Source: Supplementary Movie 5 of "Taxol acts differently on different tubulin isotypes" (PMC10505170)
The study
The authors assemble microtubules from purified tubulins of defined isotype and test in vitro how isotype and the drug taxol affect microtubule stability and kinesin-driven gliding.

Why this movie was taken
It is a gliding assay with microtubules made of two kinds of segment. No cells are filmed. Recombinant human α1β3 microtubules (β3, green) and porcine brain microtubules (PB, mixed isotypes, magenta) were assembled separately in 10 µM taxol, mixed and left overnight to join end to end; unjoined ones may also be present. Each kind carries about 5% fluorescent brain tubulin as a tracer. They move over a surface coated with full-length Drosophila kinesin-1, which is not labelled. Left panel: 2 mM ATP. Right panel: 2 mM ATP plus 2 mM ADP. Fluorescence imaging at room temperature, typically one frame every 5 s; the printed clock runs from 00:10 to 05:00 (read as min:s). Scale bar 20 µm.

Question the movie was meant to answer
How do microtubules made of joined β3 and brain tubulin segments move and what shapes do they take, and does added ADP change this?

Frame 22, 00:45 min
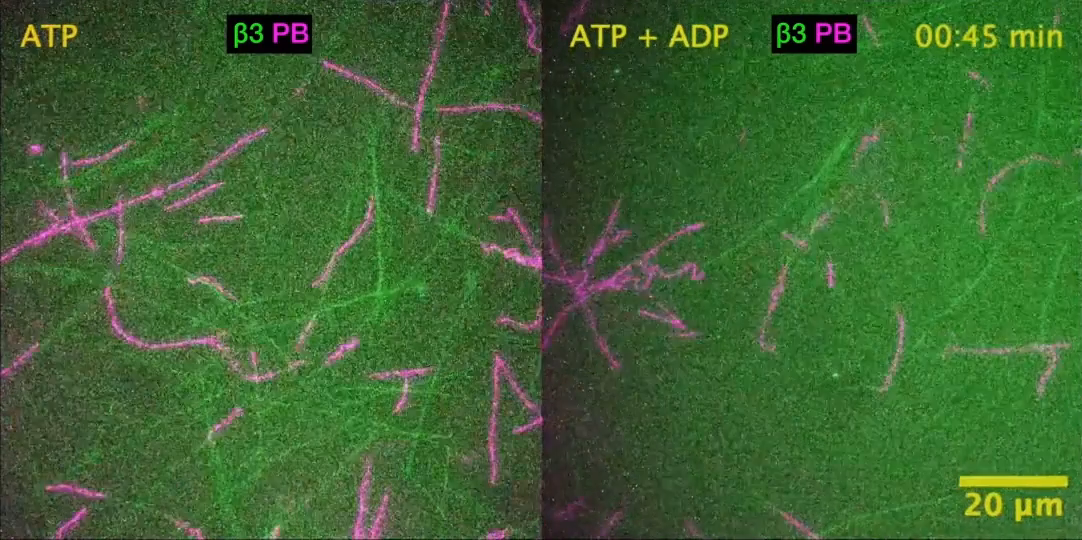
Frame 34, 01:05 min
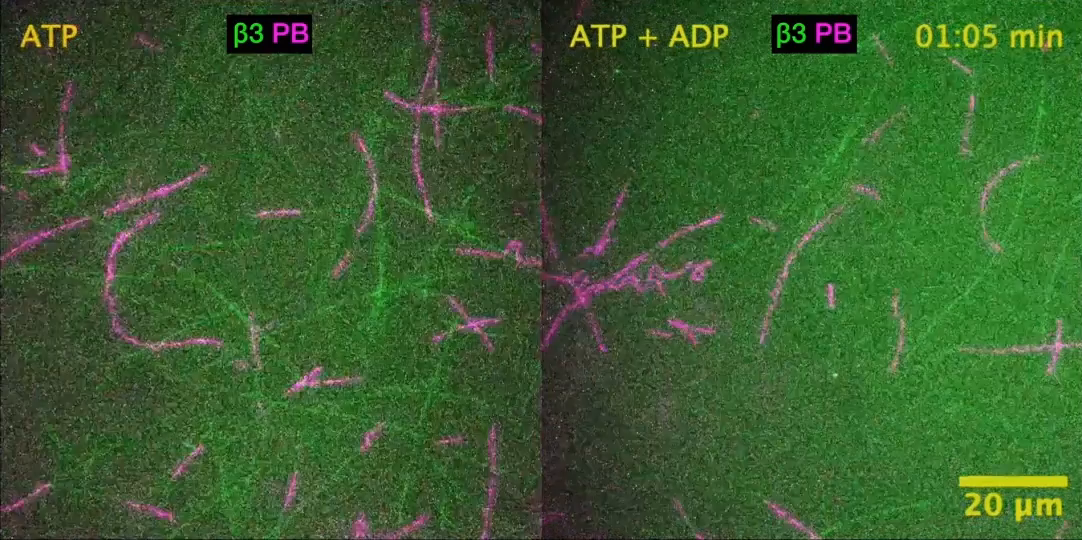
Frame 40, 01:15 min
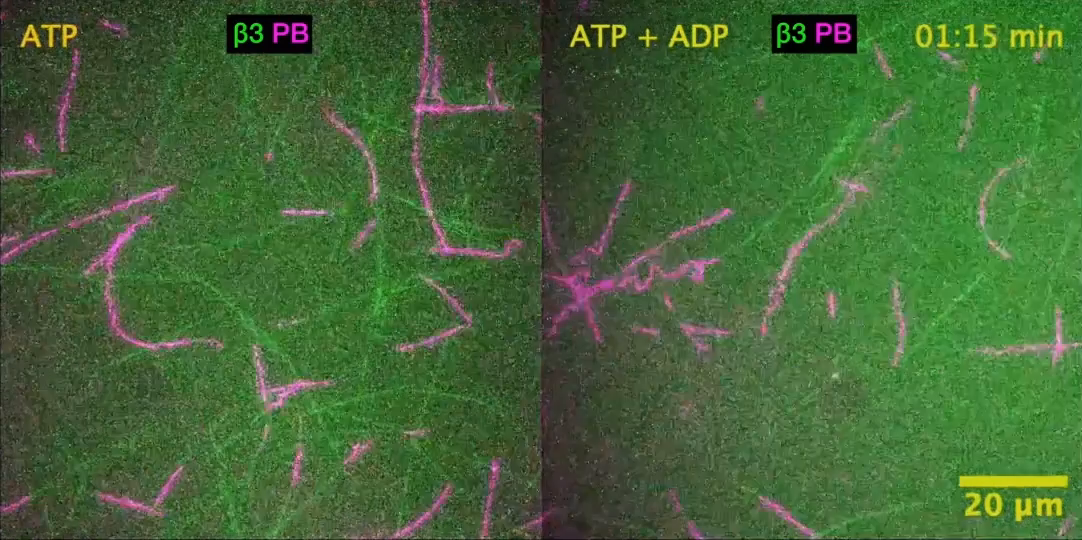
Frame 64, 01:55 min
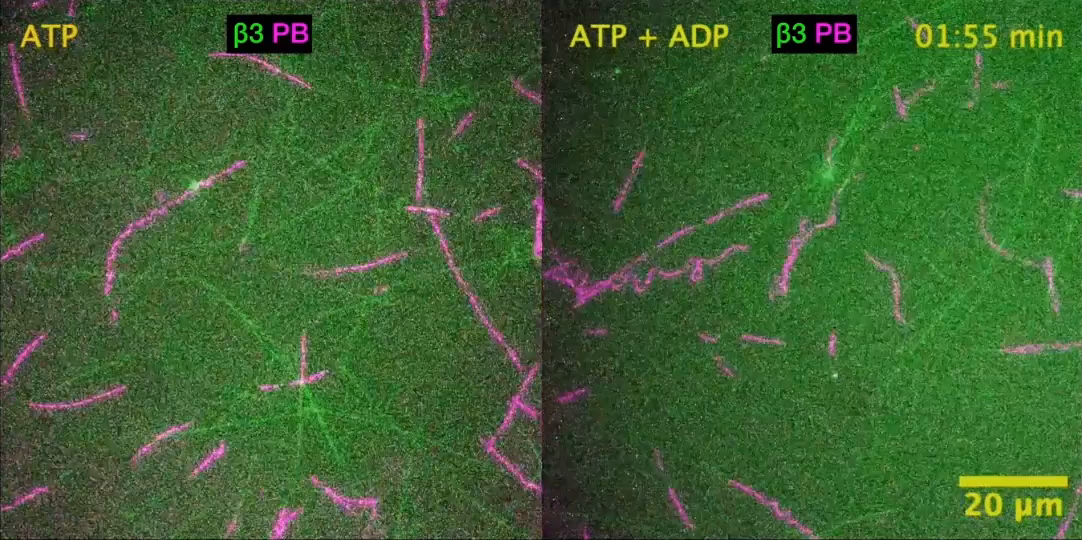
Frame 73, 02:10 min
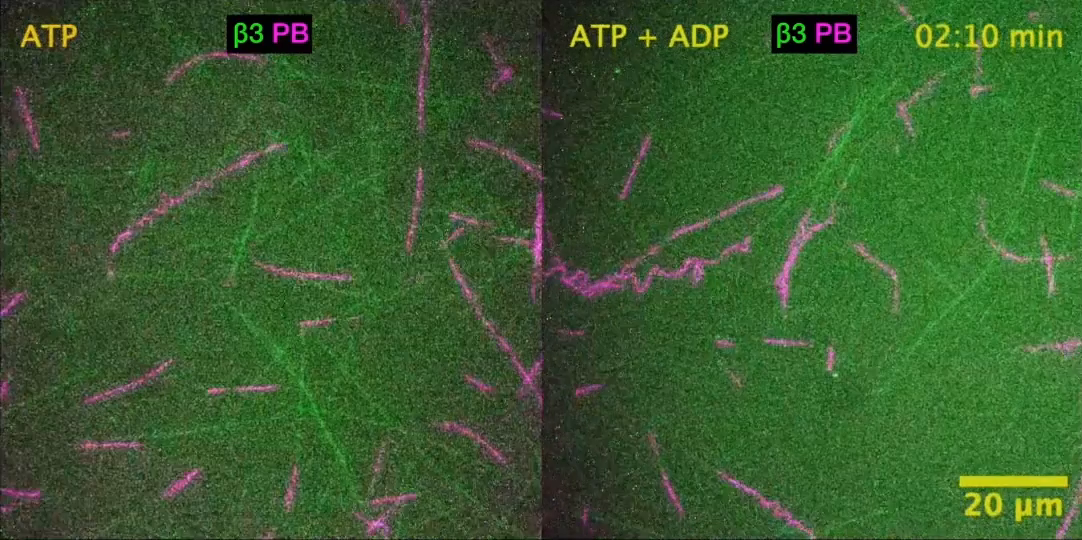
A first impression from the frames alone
Β3 threads glide markedly slower than brain microtubules on the same motors, and some seem not to move. Seen: brain filaments move about 0.6–0.7 µm/s under ATP, while traceable β3 ends move about 0.3–0.4 µm/s and an upright β3 thread holds position early on. With ADP both slow: brain to about 0.2 and β3 to about 0.12 µm/s. Established: gliding speed is usually nearly independent of microtubule length at high motor density. Inference: isotype tails, taxol-altered lattice or nonspecific sticking could cause the difference. The still β3 threads make sticking a serious rival.

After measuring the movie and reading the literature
Β3 microtubules glide slower: already the paper's result
Microtubules made only of the β3 form of tubulin really are carried more slowly by kinesin, and in the clean single-isotype control the moving β3 ends share one low speed rather than some being stuck, but the paper itself measures and plots this.

What these movies cannot test comes first: tail exchange, motor density and lattice spacing, so the cause of slow β3 gliding stays untested here. Automatic tracking of the faint β3 threads in Movie 5 also failed.

Kinesin-1 fixed to glass carries microtubules along. The first reader saw β3 threads move more slowly than brain filaments, some hardly at all.

In Movie 5, brain filaments move at a median 0.60 µm/s in ATP (33 tracks) and 0.21 with ADP (32 tracks). Of 3 β3 threads fitted in ATP, 2 gave clear speeds, 0.42 and 0.40; the third could not exclude zero. The 1 isolated ADP thread moved at 0.11, both ends advancing. One brain filament fitted the same way gave 0.51, with a range that overlaps β3. Movie 5 alone therefore supports the ATP difference only weakly; the ADP difference rests on one thread.

The 'still' thread is unresolved. One upright thread has a static lower end for 80 s, but filaments overlap there, and later an end withdraws along that track at 0.40.

Movie 6 separates sticking from slow gliding, because it films β3 and β4 alone. Of 124 β3 tip tracks, 111 move, in one peak at 0.431 ± 0.039 µm/s, with none between 0.1 and 0.3; β4 moves at 0.682 ± 0.054. Both hold through each half of the movie. Still tracks are somewhat commoner in β3 than in β4 (13 of 124 against 5 of 139, p = 0.048), which goes against me, but not than in the mix (13 of 157), and 12 of the 13 sit on signal present throughout, as fixed spots would. The first reader's refutation, that unstuck β3 runs at the fast speed, fails in this movie. Movie 4 agrees, with poor tracks.

All this is the paper's central result. Fig. 4a gives β3 431 and β4 766 nm/s in taxol, and 694 for β3 in GMPCPP. Fig. 4f gives this very ATP+ADP comparison, 216 for brain and 122 for β3. Fig. 5d gives the mixtures. The authors infer, without measuring spacing, that taxol expands β4 but not β3 lattices, and set tails aside by citing tail swaps.

The nearest outside paper opened, PMC4735607, has recombinant TUBB3 microtubules in taxol gliding at 0.65 µm/s on native KIF5. Kinesin and preparation differ, so slow β3 may not be universal.

Verdict: slower β3 gliding is real, stuck threads are not shown, and nothing is new beyond the source paper.

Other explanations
1. Sticking or pausing of β3. Against: 111 of 124 β3 tracks in one peak and no intermediate speeds; 12 of 13 still tracks on permanent signal; fast β3 in GMPCPP. For: one upright thread in Movie 5 looks static until 80–90 s; slightly more still tracks than β4, p = 0.048. About 5% as main cause.

2. C-terminal tail difference. Against: GMPCPP restores speed with tails unchanged; the paper cites β3 tail swaps on yeast tubulin with no effect on kinesin-1 velocity. Untested here. About 10%.

3. Hindered recombinant preparation. Against: recombinant β4 purified with the same tags is fast. For: another laboratory's recombinant TUBB3 glides at 0.65 µm/s. About 7%.

4. Measurement artefact from faint, crossing threads. Real for automatic β3 tracks in Movie 5; Movie 6 has none of this problem of two colours and agrees with the edge fits. About 3%.

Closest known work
PMC10505170 (opened): the source; same finding, same conditions, quantified. Nothing is left as new.

PMC4735607 (opened in passages): recombinant human TUBA1B/TUBB3 microtubules glide at 0.65 ± 0.08 µm/s (N=120) on native KIF5 with 10 µM taxol and 1 mM ATP. Same isotype and drug; different kinesin and preparation; no brain or β4 comparison in the passages read. Its β3 is faster than here, so slow β3 may depend on conditions.

PMC9617967 (opened in passages): Tubb3 level and kinesin transport in neurons; no gliding assay found.

PMC12838686 (review, opened in passages): no gliding result found.

The yeast tail-swap study was not opened; it is known only as cited in the source.

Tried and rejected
Automatic tip tracking of β3 in Movie 5: strict settings found 1 ATP track; loose settings found mostly crossings, and ADP hits near x 1060, y 480 were the scale bar. First Movie 6 counts gave 52 of 179 still tips for β3 and 72 of 235 for β4; removing tips near the crop border left 13 of 124 and 5 of 139, and 12 of the 13 lie on permanent signal. The p value near 1e-39 for β3 against β4 treats track fragments as independent and should not be taken literally. The Movie 4 ADP β3 list is dominated by near-zero tracks near x 780, y 320. The fixed front in one ADP kymograph came from the drawn line leaving the thread. Source text and Fig. 4 were read alongside the first measurements, so the pixel work was not blind to the answer.

